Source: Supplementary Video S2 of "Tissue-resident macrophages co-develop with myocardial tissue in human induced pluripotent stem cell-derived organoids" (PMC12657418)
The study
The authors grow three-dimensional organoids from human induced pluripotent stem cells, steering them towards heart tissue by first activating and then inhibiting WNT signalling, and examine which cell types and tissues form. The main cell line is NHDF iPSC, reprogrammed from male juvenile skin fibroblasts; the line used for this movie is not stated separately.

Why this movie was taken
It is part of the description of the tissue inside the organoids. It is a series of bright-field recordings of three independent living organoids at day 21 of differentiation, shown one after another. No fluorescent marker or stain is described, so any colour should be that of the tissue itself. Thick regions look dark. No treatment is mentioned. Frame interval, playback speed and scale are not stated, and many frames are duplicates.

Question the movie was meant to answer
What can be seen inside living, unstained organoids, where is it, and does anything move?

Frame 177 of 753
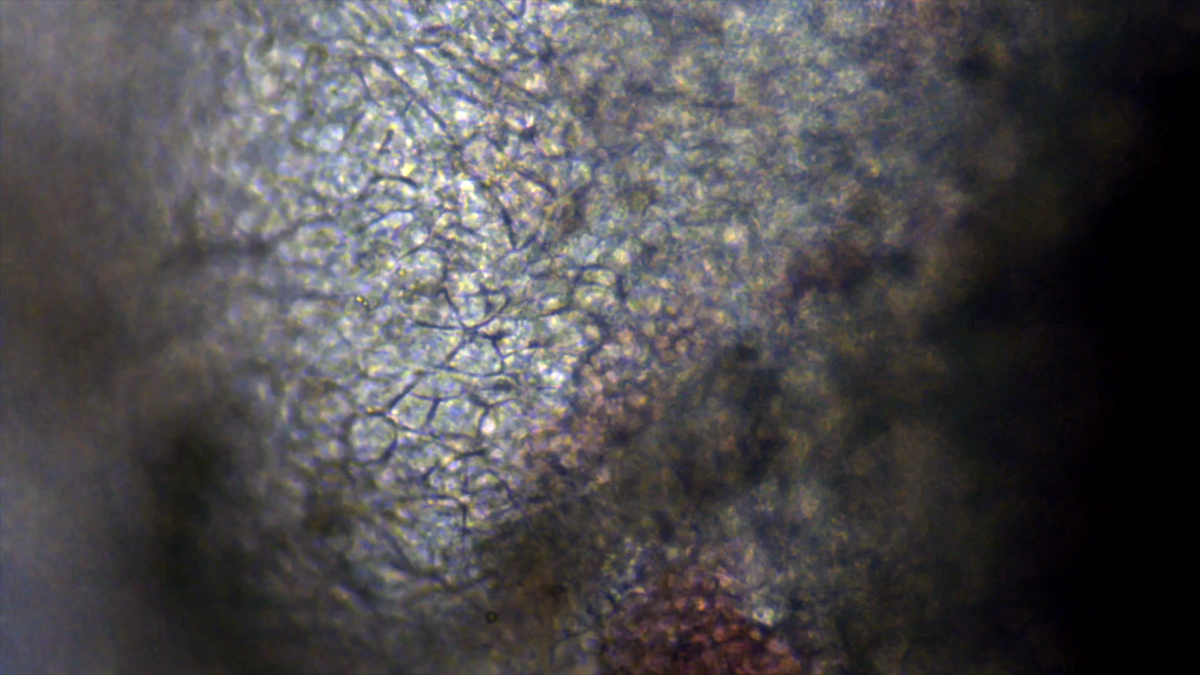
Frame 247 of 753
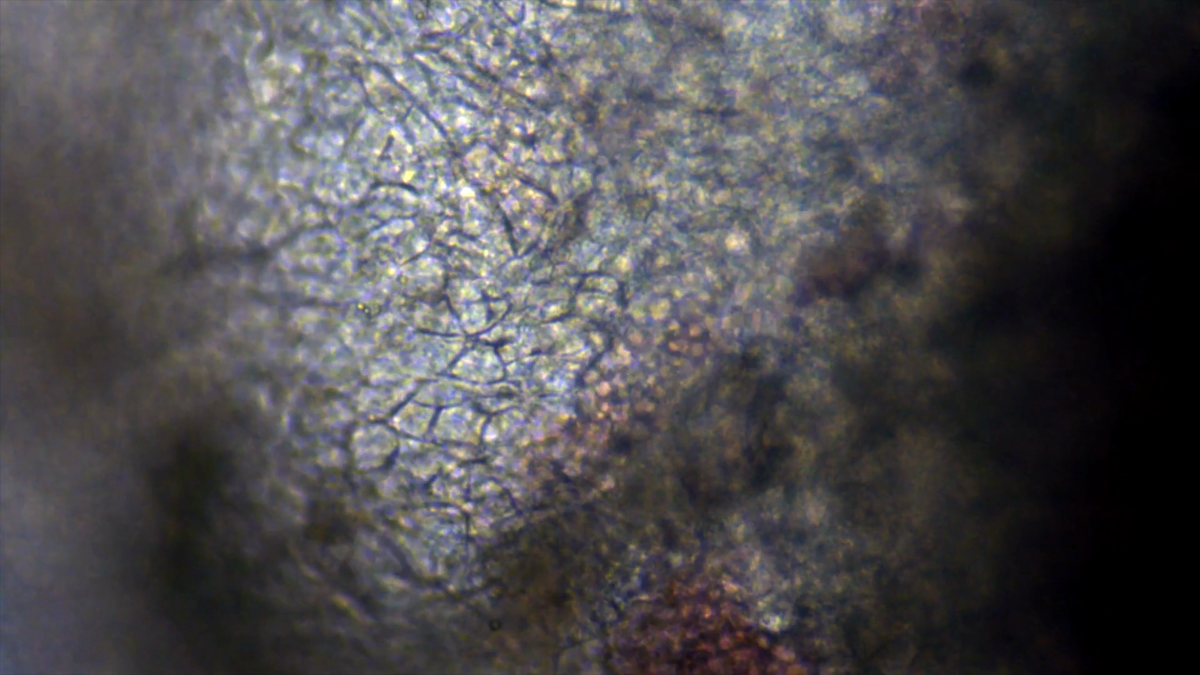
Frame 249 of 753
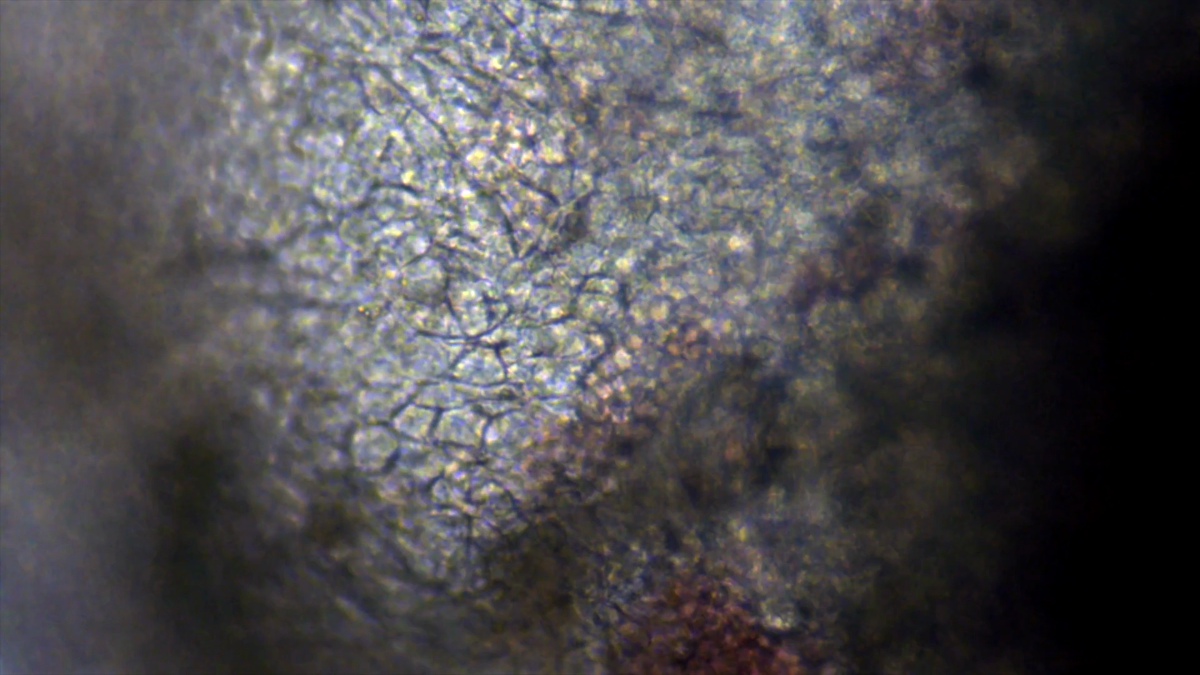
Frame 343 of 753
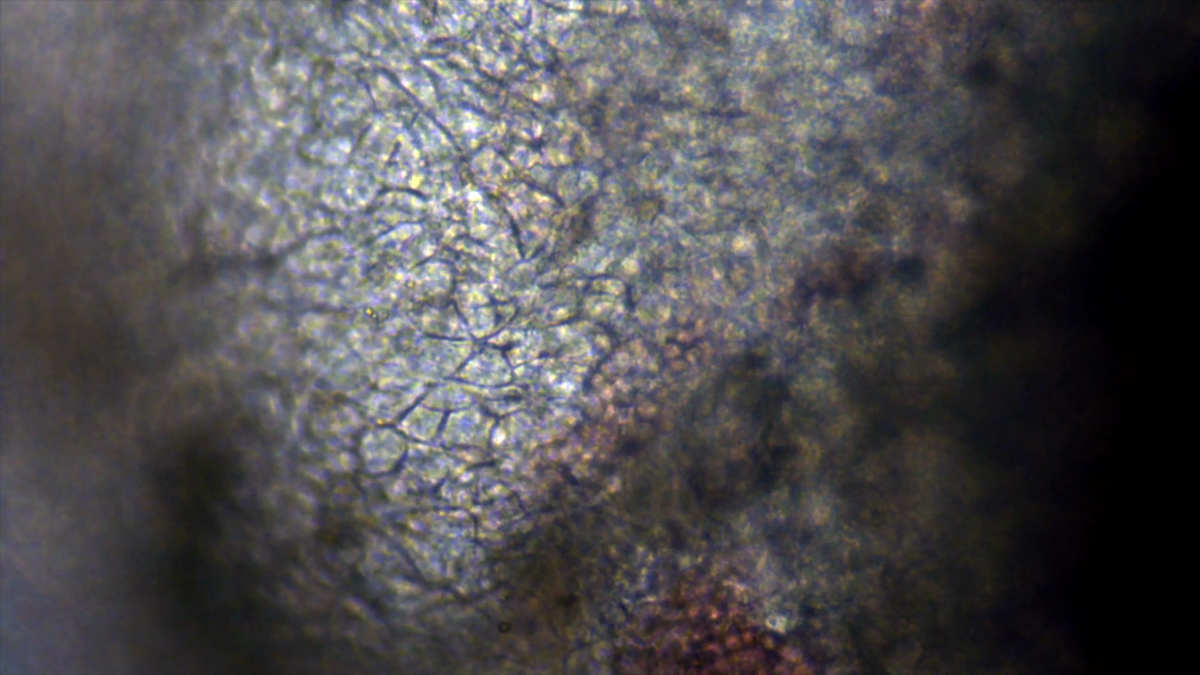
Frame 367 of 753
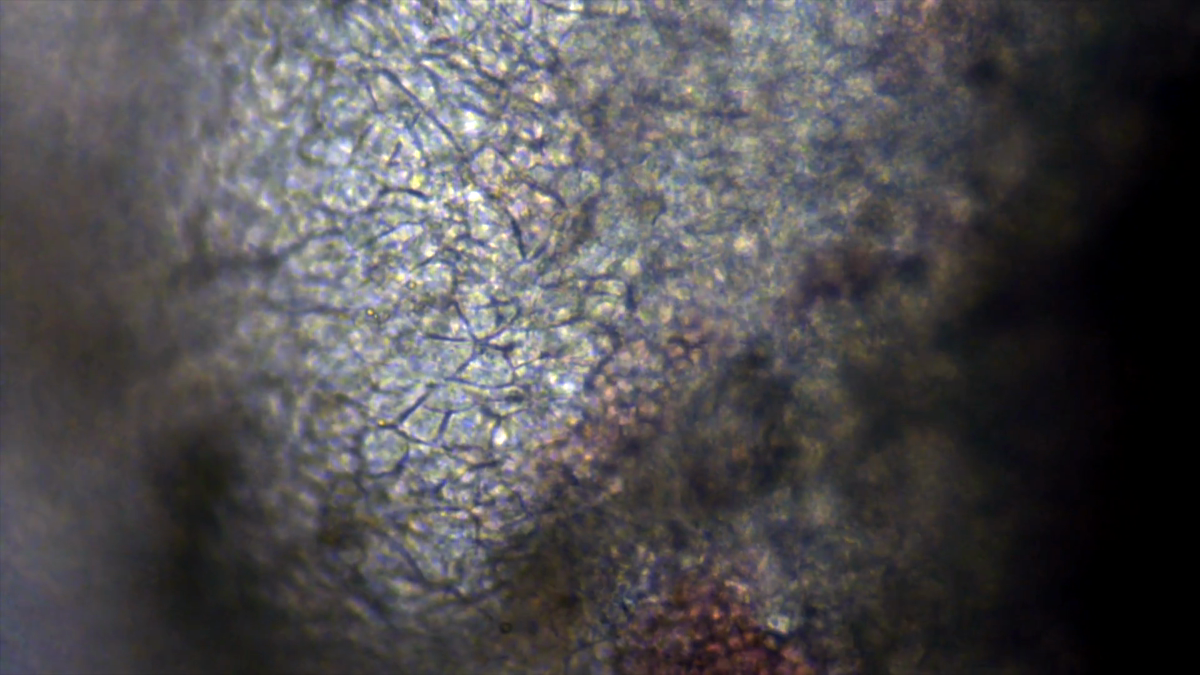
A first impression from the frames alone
All three unstained organoids contain clusters of small, rounded, naturally reddish cells, probably erythroid. Seen: where focus allows, the colour resolves into crowded, rounded cells of similar size, not a diffuse tint, and it recurs in every organoid shown. Known: haemoglobin colours living erythroid cells without a stain, and modified heart-forming organoid protocols can produce erythroid cells. Inference: blood forms alongside beating tissue here, although the background names only steering towards heart by WNT activation and inhibition. Three organoids may be a selected sample.

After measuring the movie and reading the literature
Red blood cells in heart organoids, already reported
All three unstained heart organoids in this movie contain genuinely red patches, where in focus made of packed round cells, and the paper's own caption for the movie already names them as red blood cells.

The movie shows living, unstained organoids grown towards heart tissue, filmed at day 21. The first reader saw clusters of small, round, reddish cells in each of three organoids and took them for probable red blood cells. That is right, but the paper already says so.

What is untested comes first. No absorption spectrum or blood-cell stain exists for these patches, and the paper's supporting data come from day 35. The movie alone shows colour and shape only.

The colour is real and local. In 3 of 3 organoids at least one patch is redder than every piece of non-red tissue of the same brightness, and this holds for 10 of 11 places tested. For example, the lower patch of the first organoid scores 0.54 against a maximum of 0.15, and the main patch of the third 0.41 against 0.11. The border band of the first organoid passes only narrowly, and its deeper patch fails, since 6 of 125 matched areas are as red. The red is present from the first frames and steady over time. Thick tissue or colour balance would not produce this. Where focus allows, in some patches of every organoid, the red resolves into crowded, rounded cells. Their similar size is an impression: a spacing measurement did not separate them from neighbouring tissue.

Red areas move together with nearby tissue. After alignment, 0.8 to 2.4% of small red areas show their own movement, no more than in non-red tissue, while an artificial shift of four pixels was recovered in 75 to 84%. Slow flow, or flow in poorly aligned frames, could still be missed.

The best explanation is haemoglobin in erythroid cells packed in cavities. The paper shows blood-like cells inside endothelium-lined cavities with condensing and extruded nuclei, and a small sequenced group of cells with embryonic and fetal globins but no adult HBB. Other pigments, trapped dye and muscle myoglobin fit less well.

The source caption of this file reads 'Erythrocytes in Organoids' and describes round, red cells moved by contractions in three independent organoids. Figure 5C shows the same appearance, and the text says red is seen in some organoids, so three of three is not a frequency. A 2024 study had already made heart-forming organoids with erythroid cells, using added blood growth factors. The other four movies are fluorescence renderings and cannot test the colour. The finding is correct, ordinary for this paper, and leaves nothing new.

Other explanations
1. Optics or white balance of dense tissue, about 1%. Against: 10 of 11 places exceed every brightness-matched tile. For: organoid 2 has a general warm tint (matched median up to 0.19), and the deep patch of organoid 1 is explained this way.
2. Another pigment or trapped dye, about 2%. Against: the colour belongs to round cells, the medium is not red (-0.08), and the paper finds an erythroid globin cluster. For: no spectrum.
3. Myoglobin in muscle, under 1%. Against: packed round cells while the adjacent sheet is pale; the muscle identity of that sheet is inferred.
4. Selected organoids: probably true as a limit. The text says red is seen 'in some organoids', so 3 of 3 is not an incidence.

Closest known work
PMC12657418 (source, opened): the same movie, cells and conclusion; nothing is left as new.
PMC11567889 (Dardano 2024, opened, passages only): blood-generating heart-forming organoids with an erythroid cluster (7%; GYPA, HBZ, HBE1, HBG1) and red colonies from sorted CD34+ cells. Same: heart and erythroid cells co-develop. Differs: Matrigel and added VEGF, SCF, EPO, IL-3 and other factors. I did not view its images.
PMC9352713 (abstract only): erythroid-like cells in gastruloids cultured to promote cardiovascular development; not heart organoids.

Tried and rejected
The deeper patch of organoid 1 as a red cluster: 6 of 125 matched tiles are as red. Spot spacing and autocorrelation as a cell-size test: no separation. Independent flow of red cells: no excess over non-red controls, with injected 4 px shifts recovered in 75-84%. Large shifts in organoid 3 (rms 37-41 px in every tile) are mostly common motion of the field. The first motion script failed on a library argument and was rewritten. Repeat in other movies: impossible, all fluorescence.

